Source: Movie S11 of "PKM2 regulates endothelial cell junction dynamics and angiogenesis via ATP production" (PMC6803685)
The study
The authors silence PKM2 with siRNA, or inhibit its activity with the drug shikonin, in cultured human umbilical vein endothelial cells (HUVECs) and in mouse retina, and test what this does to cell-cell junctions, migration, ATP and vessel sprouting.

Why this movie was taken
It is the vehicle-treated control, without added VEGF, in a set of four LifeAct movies (vehicle or shikonin, each without and with VEGF). The HUVECs were transduced with lentivirus coding for LifeAct-EGFP, which labels F-actin (green, the only channel); junctions and nuclei have no marker of their own. Single panel, live confocal imaging at 37 °C, one frame per minute, 15 frames. The printed clock runs from 00:00 to 00:14 and is followed by "min"; the legend says it is hh:mm, so the movie covers 14 min. Scale bar 10 µm.

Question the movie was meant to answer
How does F-actin at the contacts between neighbouring endothelial cells behave over minutes, in the absence of shikonin and added VEGF?

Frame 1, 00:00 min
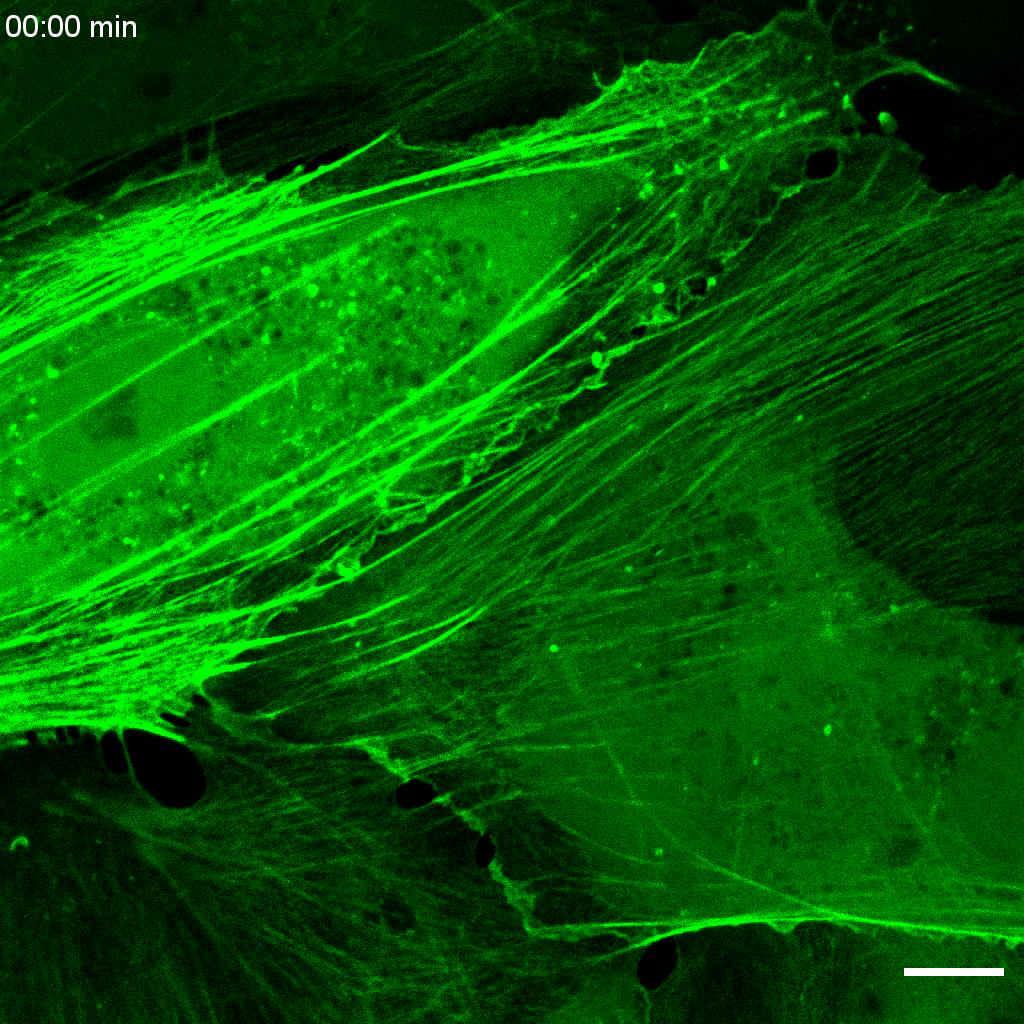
These are human umbilical vein endothelial cells meeting in a monolayer, whose job in a vessel is to hold a barrier while staying able to remodel it. In endothelium generally, VE-cadherin joins neighbours and connects through catenins to actin. Myosin-driven bundles pull on these contacts. Arp2/3-driven sheets, known in HUVECs as junction-associated intermittent lamellipodia, push over the neighbour at weak sites and lay down new VE-cadherin adhesion [PMC5738342, PMC7815704]. Both use ATP, which is why the study asks whether PKM2 matters here; this control shows baseline behaviour without shikonin or added VEGF.

The monolayer starts out joined but under probable tension, with incomplete contacts. LifeAct shows thick parallel stress fibres along the brightest cell and finer arrays in its neighbours; the brightness difference between cells may largely reflect reporter expression. Along its long border with the neighbour, the bright cell carries a lacy, folded actin network with small round openings, suggesting overlapping or ruffling membrane. Where it meets the cell below, its fibres converge on a serrated edge beside a gap about 9 by 5.5 µm, which a thin actin strand separates from a smaller one. Two more gaps interrupt the border between the two dimmer cells, and another, about 5 by 3 µm, lies just outside the thick actin bundle at the lower dim cell's edge. They are probably true openings, although without a junction marker, adhesion itself cannot be seen. Whether they are opening or closing needs later frames.

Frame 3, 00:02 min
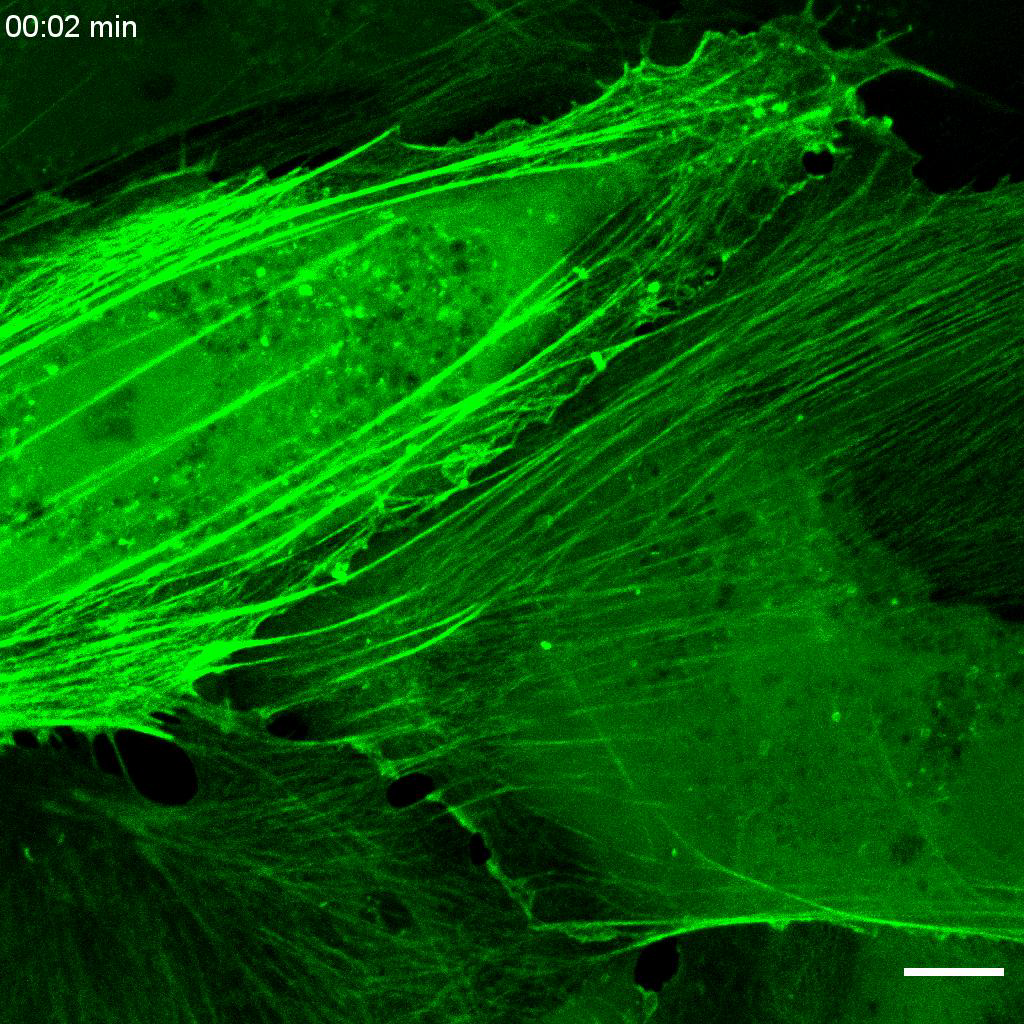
The contacts are remodelling in both directions at once: a new gap opens near where the three cells meet, while membrane keeps advancing elsewhere. On the border between the two dimmer cells, about 7 µm from the bright cell's serrated corner, a dim, thin contact goes dark within a minute and by 00:02 is a smooth opening about 4 µm long. A smaller gap opens right at the corner at 00:01 and is covered by membrane again at 00:02, so some breaks last only a minute. The large gap hardly changes and keeps its bridging strand. Pulling by stress fibres, which fan out from this spot in the dimmer neighbour as well as converging in the bright cell, probably thins and parts the weakly attached membrane, although membrane lifting out of the focal plane could look similar.

Along the long border the bright cell builds a new curled actin ruffle between 00:01 and 00:02, and the small openings near its far end shrink or change shape. At that end its actin-rich edge also advances with short spikes, consistent with branched-actin protrusion. The main stress fibres keep their layout, so the fast turnover is at the margins.

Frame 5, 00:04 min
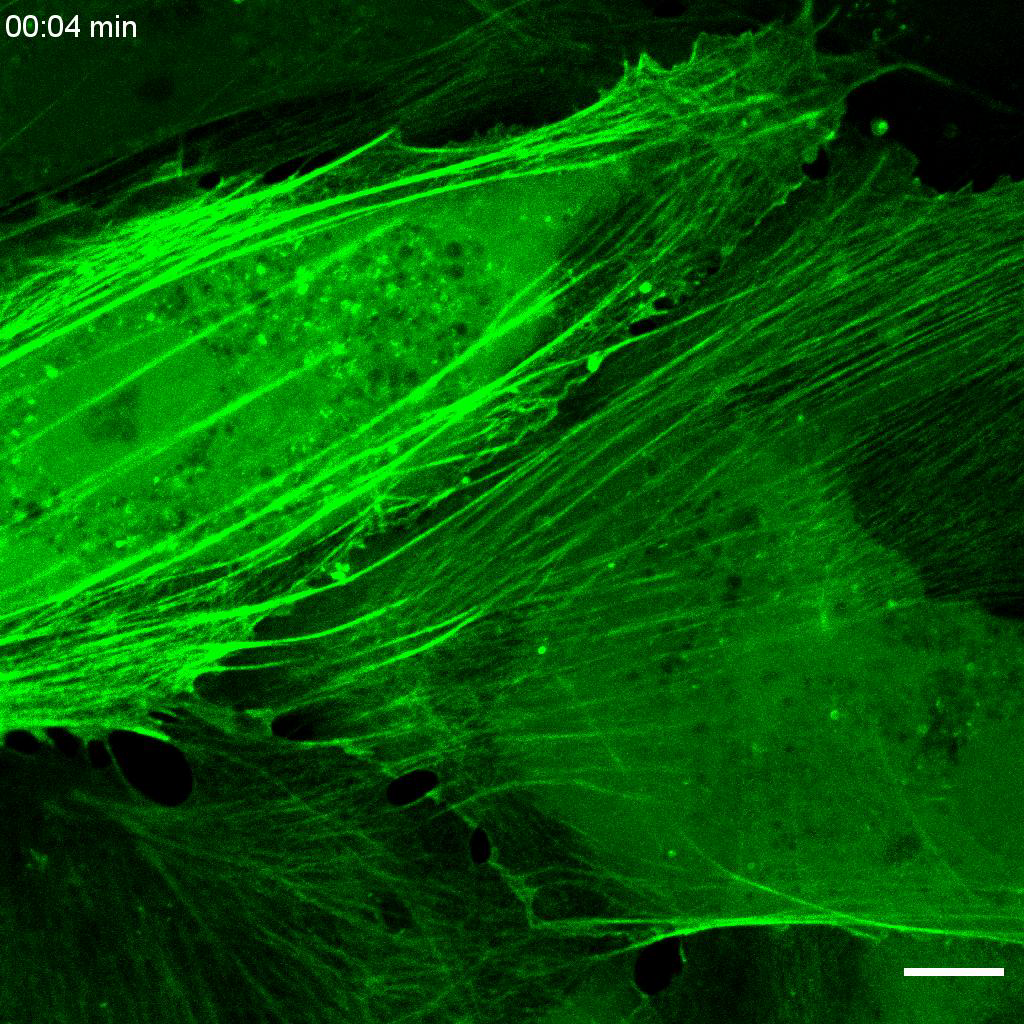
The protrusive phase reverses along much of the bright cell's border, while some weak contacts at its tension-loaded edge open further. The curled ruffle is gone by 00:03, leaving a flatter, lacy network. At the far end, the cell loses most of its actin-rich spots and pulls its margin back slightly from the open space. Branched actin is probably disassembling as fast as it was built, though a small focus shift toward the cell base could exaggerate the loss.

On the serrated side, two small gaps beneath the converging stress fibres more than double in area and become rounder, separated by thin strands. Gap shape probably reflects membrane pulled between surviving adhesions. The change is not uniform: the small gap right beside the large one narrows, the large gap stays the same size, and the recent three-cell gap holds at about 4 µm. The gap outside the lower dim cell's edge bundle widens a little. Closure is equally local on the long border, where the round opening at the far end is partly covered by 00:04 while openings nearer the middle widen. The stress fibres keep their layout, consistent with sustained tension.

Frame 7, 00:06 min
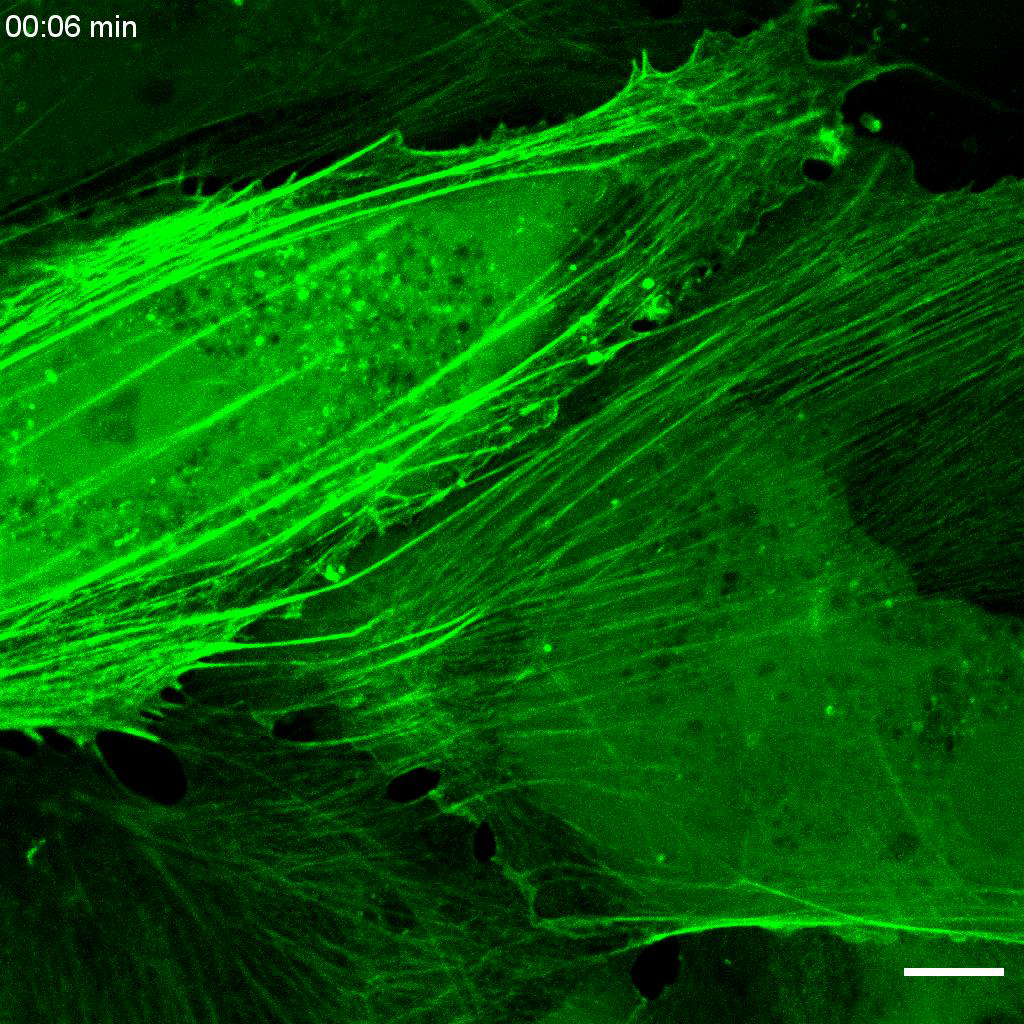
The bright cell switches back to local protrusion at its far end while its tension-loaded corner keeps pulling away. Next to the round opening beside the open space, an actin-rich, ruffled patch starts at 00:05 and is dense by 00:06. Another curls up around the small openings midway along the long border, partly covering one. Renewed Arp2/3-driven assembly at weak contacts is a likely cause, although the round opening itself has not closed, so its earlier narrowing did not lead to sealing.

At the serrated corner, the bright cell's edge draws back by roughly 1–2 µm, leaving short actin spikes and a new small hole, probably where membrane retracts between remaining adhesions. Beside it, the small gap next to the large one shrinks at 00:05 and is essentially closed by 00:06. The large gap keeps the same area, about 39 µm², so it has not absorbed its neighbour; the strand between them now forms the large gap's rim, with membrane behind it. A nearby straight fibre becomes kinked, suggesting a local change in tension or anchorage. Most stress fibres keep their layout, and the gaps between the dimmer cells barely change.

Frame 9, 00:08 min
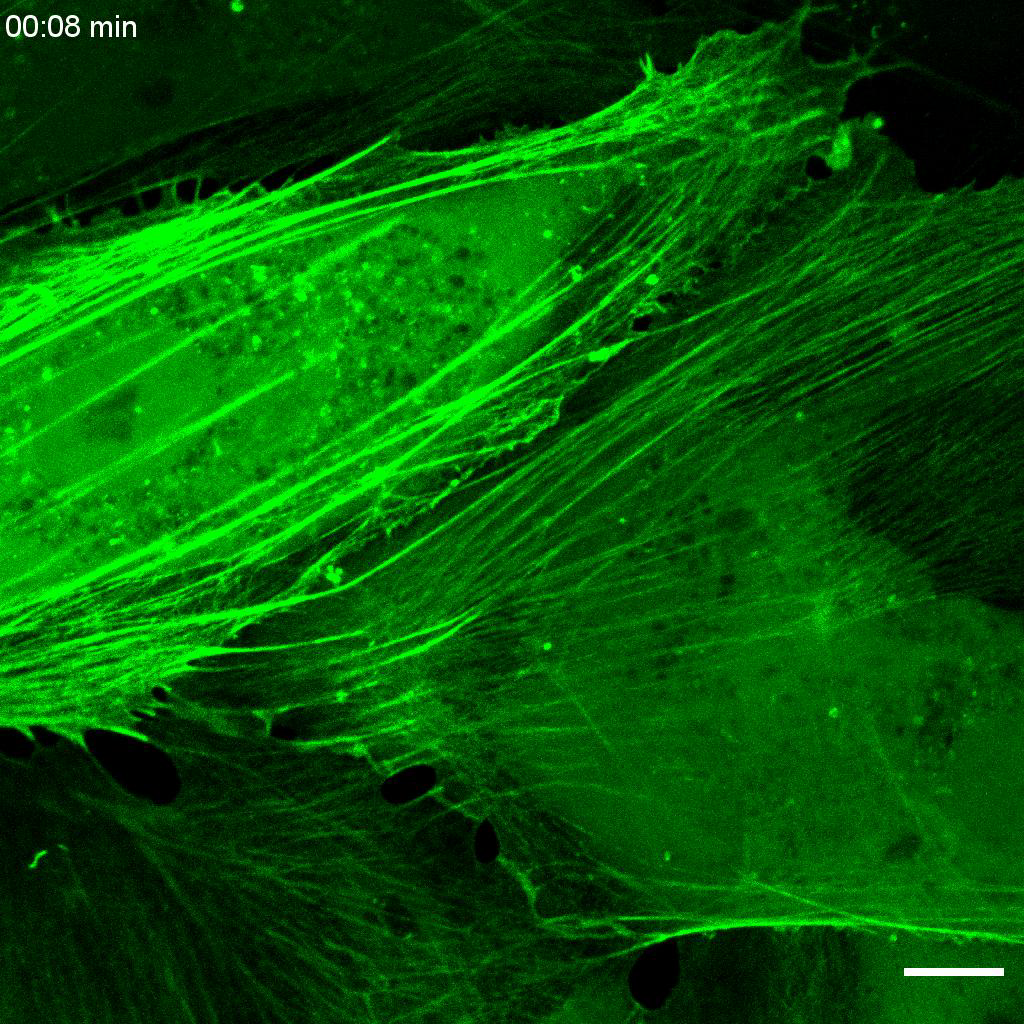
The cells partly reseal the three-cell contact while the bright cell's opposite border comes apart, so the monolayer trades gaps rather than simply losing cohesion. Faint actin-containing membrane covers almost the whole three-cell gap at 00:07, and by 00:08 only a corner about 2.5 µm long is dark, against about 4 µm at 00:06. Thin lamellipodial spreading is the likely cause, although relaxation of the surrounding tension could help. The large gap beside the serrated corner stays open and slides along the bright cell's edge, becoming longer and narrower.

Along the bright cell's opposite margin, a row of small gaps widens between thin actin strands. These strands resemble retraction fibres, suggesting that the edge draws back between persistent attachments. One gap between the dimmer cells and the gap outside the lower dim cell's edge bundle each grow by roughly a fifth to a quarter.

On the long border, both ruffles seen at 00:06 break up within a minute. By 00:08 the far end builds another, which overlaps the rim of the round opening without sealing it, and midway along the border the folded, actin-rich margin becomes more continuous. The main stress fibres persist, so rapid assembly and disassembly remain concentrated at the edges.

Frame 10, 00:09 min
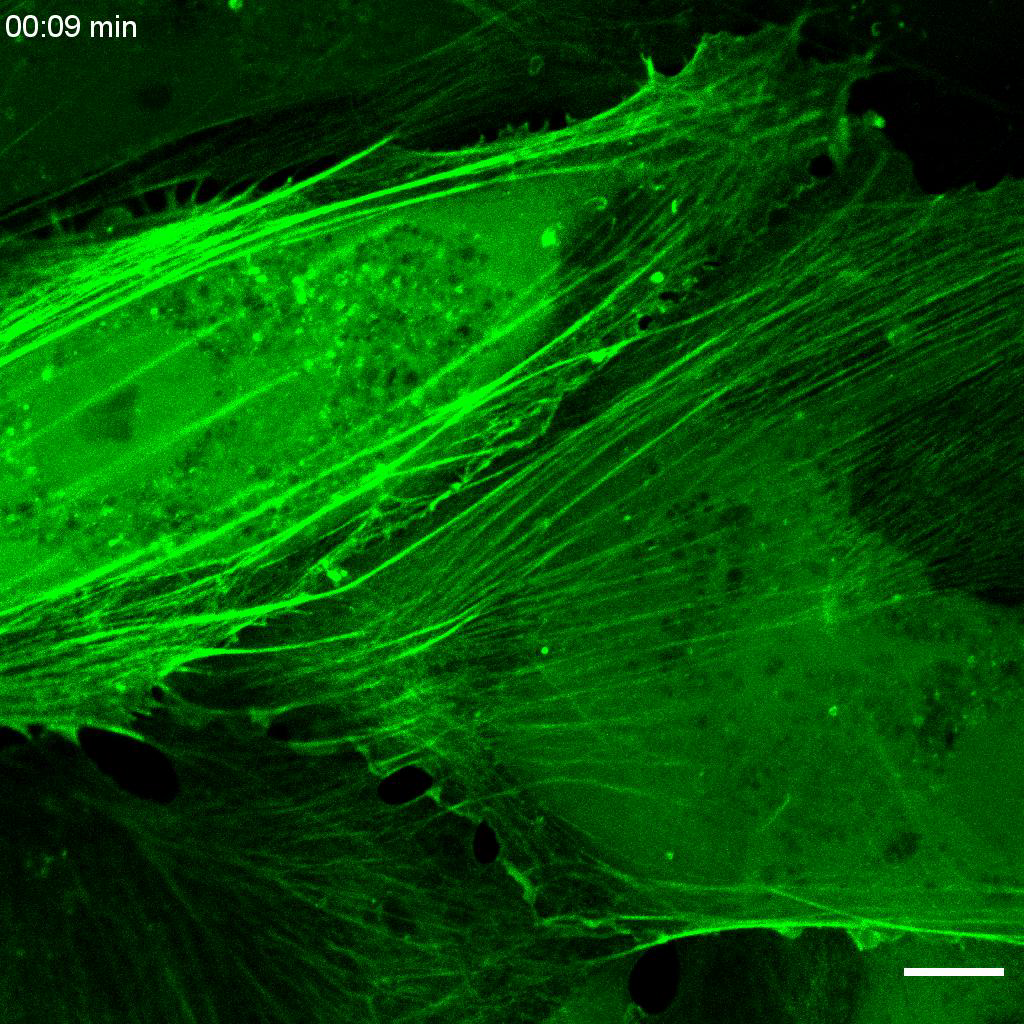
The cells keep shifting where they protrude: the long-border ruffles fade while new actin-rich protrusions appear on other margins. By 00:09 the ruffle beside the round opening has thinned without closing it, and the folded margin midway along the border is less dense. Meanwhile, the lower dim cell forms two small ruffles outside the thick actin bundle along its lower edge, and the bright cell grows short curved spikes on its opposite margin. Short-lived bursts of branched-actin assembly probably explain this, showing that protrusion is not confined to the bright cell.

Near the serrated corner, the smallest gap beside the large one shrinks, and faint membrane still covers much of the three-cell contact. The large gap and those between the dimmer cells persist. Fibres over the bright cell's centre weaken as its vesicles become more distinct, so a slight upward focus shift is likelier than sudden stress-fibre disassembly; the main peripheral bundles remain.

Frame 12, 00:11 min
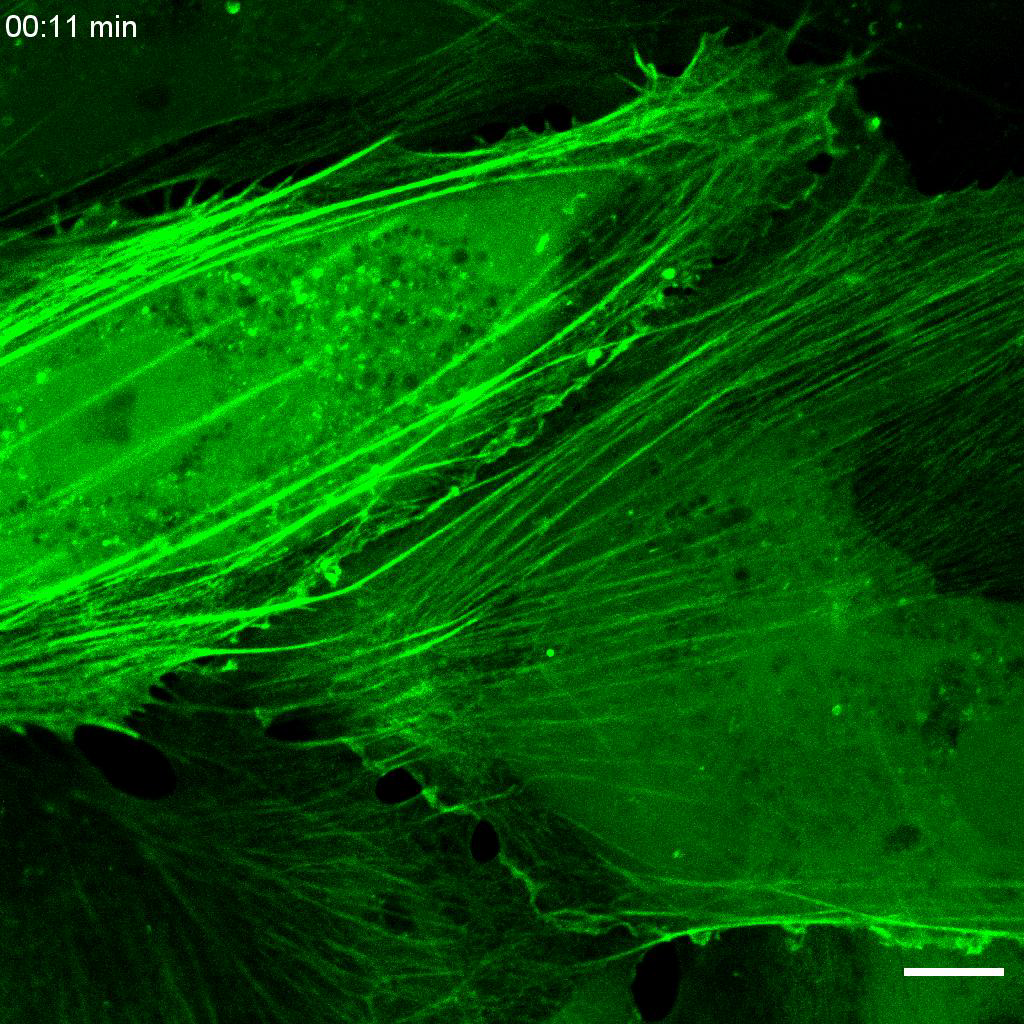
Ruffling at the margins now has mixed outcomes: one small opening appears to close, while the three-cell contact fails again. Midway along the long border, the bright cell raises a dense actin patch over the paired small openings at 00:10. It collapses within a minute; the lower opening is no longer visible, but the upper one re-emerges as a row of holes about 3 µm long, wider than before. Branched-actin protrusion may have laid membrane across only one of the two weak contacts, though adhesion is unseen. The round opening at the far end becomes irregular after another brief ruffle but stays open.

The three-cell gap lengthens again to nearly 5 µm, so its resealing by 00:08 was temporary. Thin membrane there probably had not anchored firmly enough to resist tension. Small gaps also reappear between spikes at the serrated corner, and the large gap begins to enlarge as well as slide.

The lower dim cell's protrusions spread into a row of ruffles along its tense edge bundle, suggesting that contractile and protrusive actin work side by side. Yet the gap outside the same bundle keeps growing, to about 8 µm long. One gap between the dimmer cells shrinks by about a fifth while its neighbour grows.

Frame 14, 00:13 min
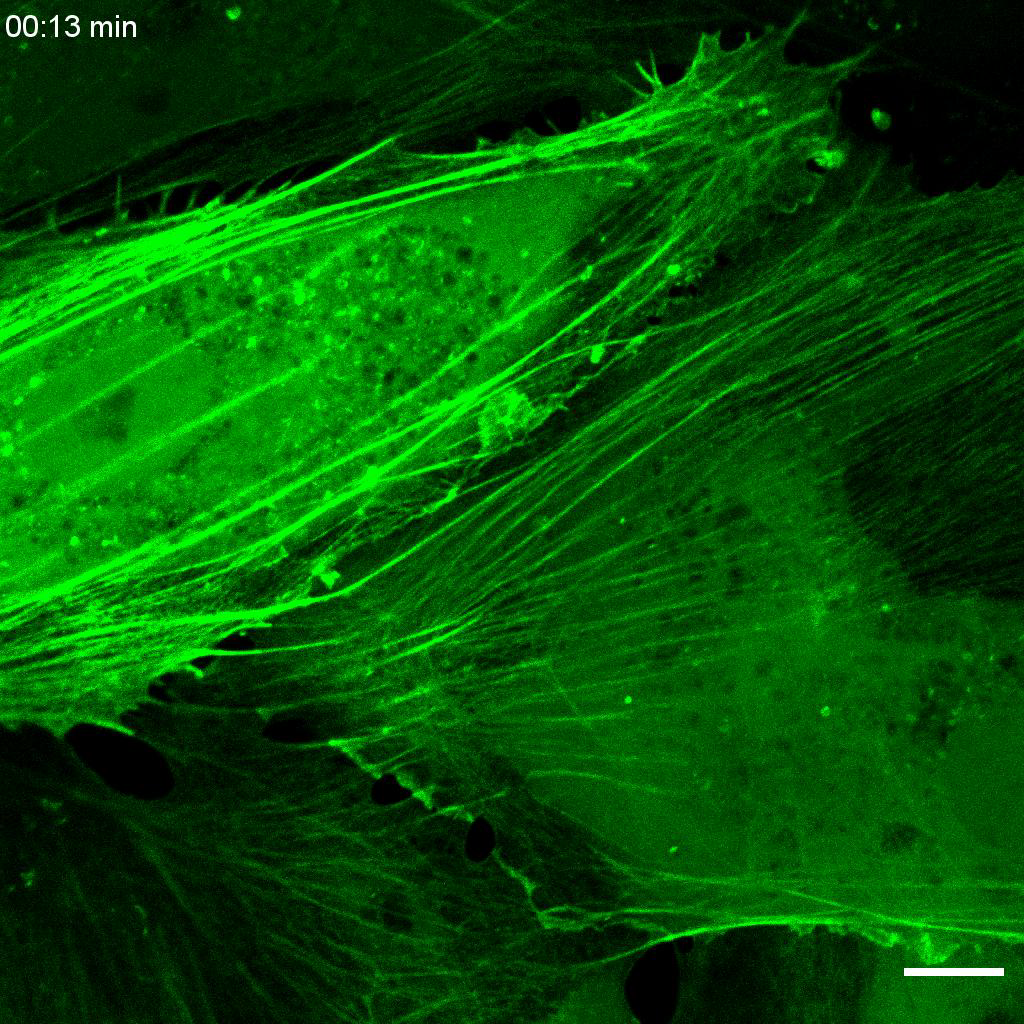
The bright cell concentrates its actin assembly in two new bursts on the long border, while weak contacts elsewhere part again. About midway along, the lacy margin gathers by 00:12 into a dense ruffle, which by 00:13 has grown and folded back over the cell. It probably represents Arp2/3-driven membrane lifting rather than spreading over the neighbour. At the far end, another ruffle builds on the rim of the round opening, leaving only a narrow slit, its most complete cover yet. Between these sites, the row of tiny holes enlarges and the lower opening reappears, so the closure at 00:11 probably did not hold.

At the serrated corner, a new gap opens between taut fibres and older ones widen; those on the bright cell's opposite margin also enlarge. Between the dimmer cells, one gap shrinks by about a third as actin thickens beside it. The lower cell's row of ruffles largely subsides, except for one larger patch. The gap outside its edge bundle grows further, past the edge of the field, and a second small gap opens beside it at the bundle, so ruffling has not stopped this contact from parting. Stress fibres persist, so tension probably continues to challenge these short-lived repairs.

